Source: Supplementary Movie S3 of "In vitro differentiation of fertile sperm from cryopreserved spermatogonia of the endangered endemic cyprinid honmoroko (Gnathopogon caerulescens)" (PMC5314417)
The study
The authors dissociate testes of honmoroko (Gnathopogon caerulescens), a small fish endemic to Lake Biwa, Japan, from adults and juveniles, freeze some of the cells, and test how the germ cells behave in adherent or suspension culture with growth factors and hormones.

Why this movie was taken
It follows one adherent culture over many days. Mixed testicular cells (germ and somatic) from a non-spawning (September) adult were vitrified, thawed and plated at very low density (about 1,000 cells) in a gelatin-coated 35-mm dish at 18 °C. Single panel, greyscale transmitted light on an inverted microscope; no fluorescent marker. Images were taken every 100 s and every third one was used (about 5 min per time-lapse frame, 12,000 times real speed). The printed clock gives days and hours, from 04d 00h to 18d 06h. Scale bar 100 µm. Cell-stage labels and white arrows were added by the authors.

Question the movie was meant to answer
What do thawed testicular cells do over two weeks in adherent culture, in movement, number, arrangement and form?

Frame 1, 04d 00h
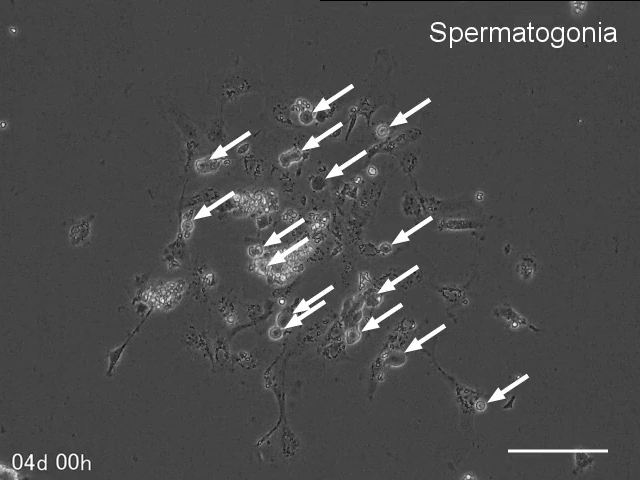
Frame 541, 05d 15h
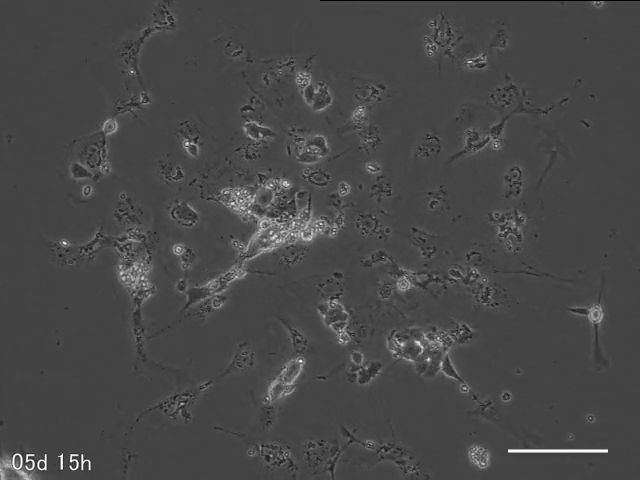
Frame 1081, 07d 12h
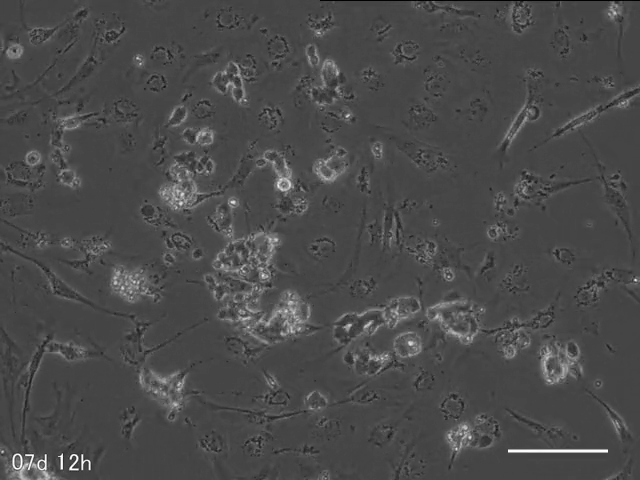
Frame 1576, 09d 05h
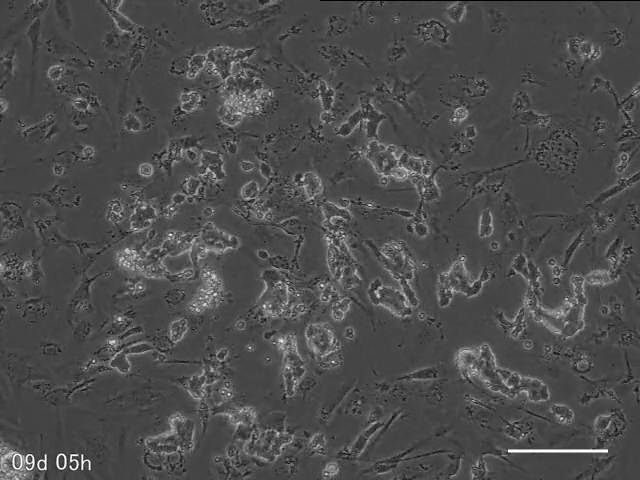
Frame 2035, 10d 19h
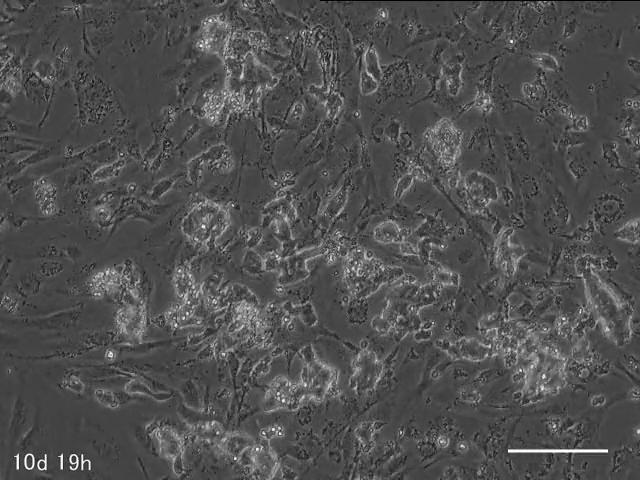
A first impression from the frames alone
The starting colony is far too dense for random plating of about 1,000 single cells. Seen: at 04d 00h the field (about 650 x 480 um from the scale bar) holds dozens of cells in one roughly circular patch with nearly empty gelatin around it. About fifteen of them are marked as spermatogonia, and there are several refractile clumps. Established: a 35-mm dish has about 960 mm2 of floor, so 1,000 evenly spread cells give about one per mm2, or well under one per field. Inference: dozens of cells from one founder would need five or six doublings in four days, which is implausible at 18 C. The colony more likely grew from an undissociated tissue fragment, or from cells plated or settled in a small spot. This matters for the movie's question. A fragment could carry in germ cells already linked in cysts, or at later stages, so the spermatocyte and sperm labels need not describe progeny of the marked single spermatogonia.

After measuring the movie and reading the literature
Starting patch probably began as a cell clump
In the one patch of fish testis cells filmed, crowding at day 4 is hundreds of times what even plating would give, so it probably began as a small mixed cell clump rather than scattered single cells, although nothing was filmed before day 4.

What is missing comes first. Nothing was filmed before day 4, there is one patch in one dish, and neither other movie opened starts early enough to help. How the patch arose is inferred.

What is seen is solid. The first reader said the opening colony is too crowded for about 1,000 cells spread over a 35-mm dish. The field holds one roundish patch on nearly bare floor, with 15 arrowed spermatogonia, many somatic-looking cells and three bright granular clumps. The detector finds 77-118 bodies, but an overlay shows specks, line artefacts and split cells; I judge about 60-70 cells by eye. Near the centre the detected density is about 800 times nominal, and it would remain hundreds of times nominal after allowing for false hits. Even spreading would almost never put 15 cells so close together.

Growth from one or two cells fits poorly. Bodies double in about 72 h, which points to tens of founders if earlier growth was similar. Gathering of scattered cells also fits poorly: the motion field spreads in 5 of 5 time windows, and the outskirts fill while the centre holds its number. But on the first day the spread is seen on 3 of 4 sides, with none on the right and some rotation. Extrapolating the radius backwards does not settle when, or whether, the patch was compact: a diffusive fit allows a point start at plating and a linear fit does not.

The Methods make a clump plausible: one 100-µm mesh, low-speed pellets, and no finer filter before culture. Dissociated cells are said to assemble by themselves in suspension, and a juvenile first-week still shows a similar mixed cluster. I put a surviving or re-formed clump at about 75%, and uneven settling of single cells at about 15%. The bright clumps may be debris.

The first reader's wider worry is only partly answered. September testes show 1.7% spermatocytes and 0.0% haploid cells in one figure but 0.7% in the haploid gate in another, so a trace of later cells cannot be ruled out. The EdU tracing that links early cells to sperm was done in juvenile cultures. For this dish, descent of the labelled sperm from the arrowed spermatogonia is untested.

Incomplete digestion and clumping are known in fish germ-cell culture. What is new is a measured caution about one movie, not a discovery.

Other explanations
1. Single cells settled in a small spot (swirl, meniscus, un-dispersed drop): about 15%. For: no spreading step is described, and the linear radius fit implies the patch already had width at plating. Against: 4.5 ml of medium, and a very large local enrichment is needed. Not excluded.
2. Scattered cells migrating together on days 0-4: about 6%. For: cells are motile and exchange with clumps. Against: net divergence from the first moving frames. Motion before day 4 is unseen, so a reversal is possible.
3. Growth from one or two founders: about 2%. Against: germ and somatic types together need at least two lineages; 60 cells from one needs about 16 h per doubling, against 72 h measured, if early growth was similar.
4. Count or dilution wrong as the sole cause: about 2%. For: clumps are easily undercounted. Against: a uniformly denser dish would not leave bare floor around one patch.
5. First reader's consequence, that later-stage germ cells were carried in: weakened, not excluded. Supplementary Fig. S1 gives 1.7% spermatocytes and 0.0% haploid for September testes, but Fig. 5 gives 0.7% in the haploid gate before culture for non-spawning adults, rising to 9.7% after adherent culture. EdU given on days 2-4 reached spermatocytes and sperm, but in fresh juvenile cultures, not in this dish. Pre-existing spermatogonial pairs or cysts remain possible.

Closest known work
Nearest opened: PMC7226347 (review of fish spermatogonial stem cells, opened by keyword). Same: insufficient digestion may lower the yield of single cells; germ cells in co-culture attach to somatic cells and form clumps; early studies were uncertain whether germ cells in clumps grow in vitro. Different: not this species or movie. Left as new: only the density mismatch and measured spread in this one movie.
PMC5314417 (source, opened): same cells, self-assembly in suspension; does not discuss how the S3 patch began.
PMC10830753 (mouse germ-cell clusters at low plating density; search abstract only, a check, not opened): different animal and question.
Five searches found no closer report.

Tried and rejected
Coarse mask merged the central patch (28 objects). TV-L1 optical flow returned nothing; replaced by block matching with a control, then by a centre-free divergence fit. Dating the compact start from the radius failed: the answer depends on the model. Bodies in the field-edge band stayed at 11-22 over the first 30 h, giving no clear sign of inflow or outflow. Following cells out of the bright clumps by eye did not show them to be the source. Clock interpolation in a check ignored the title hold; corrected in a check.

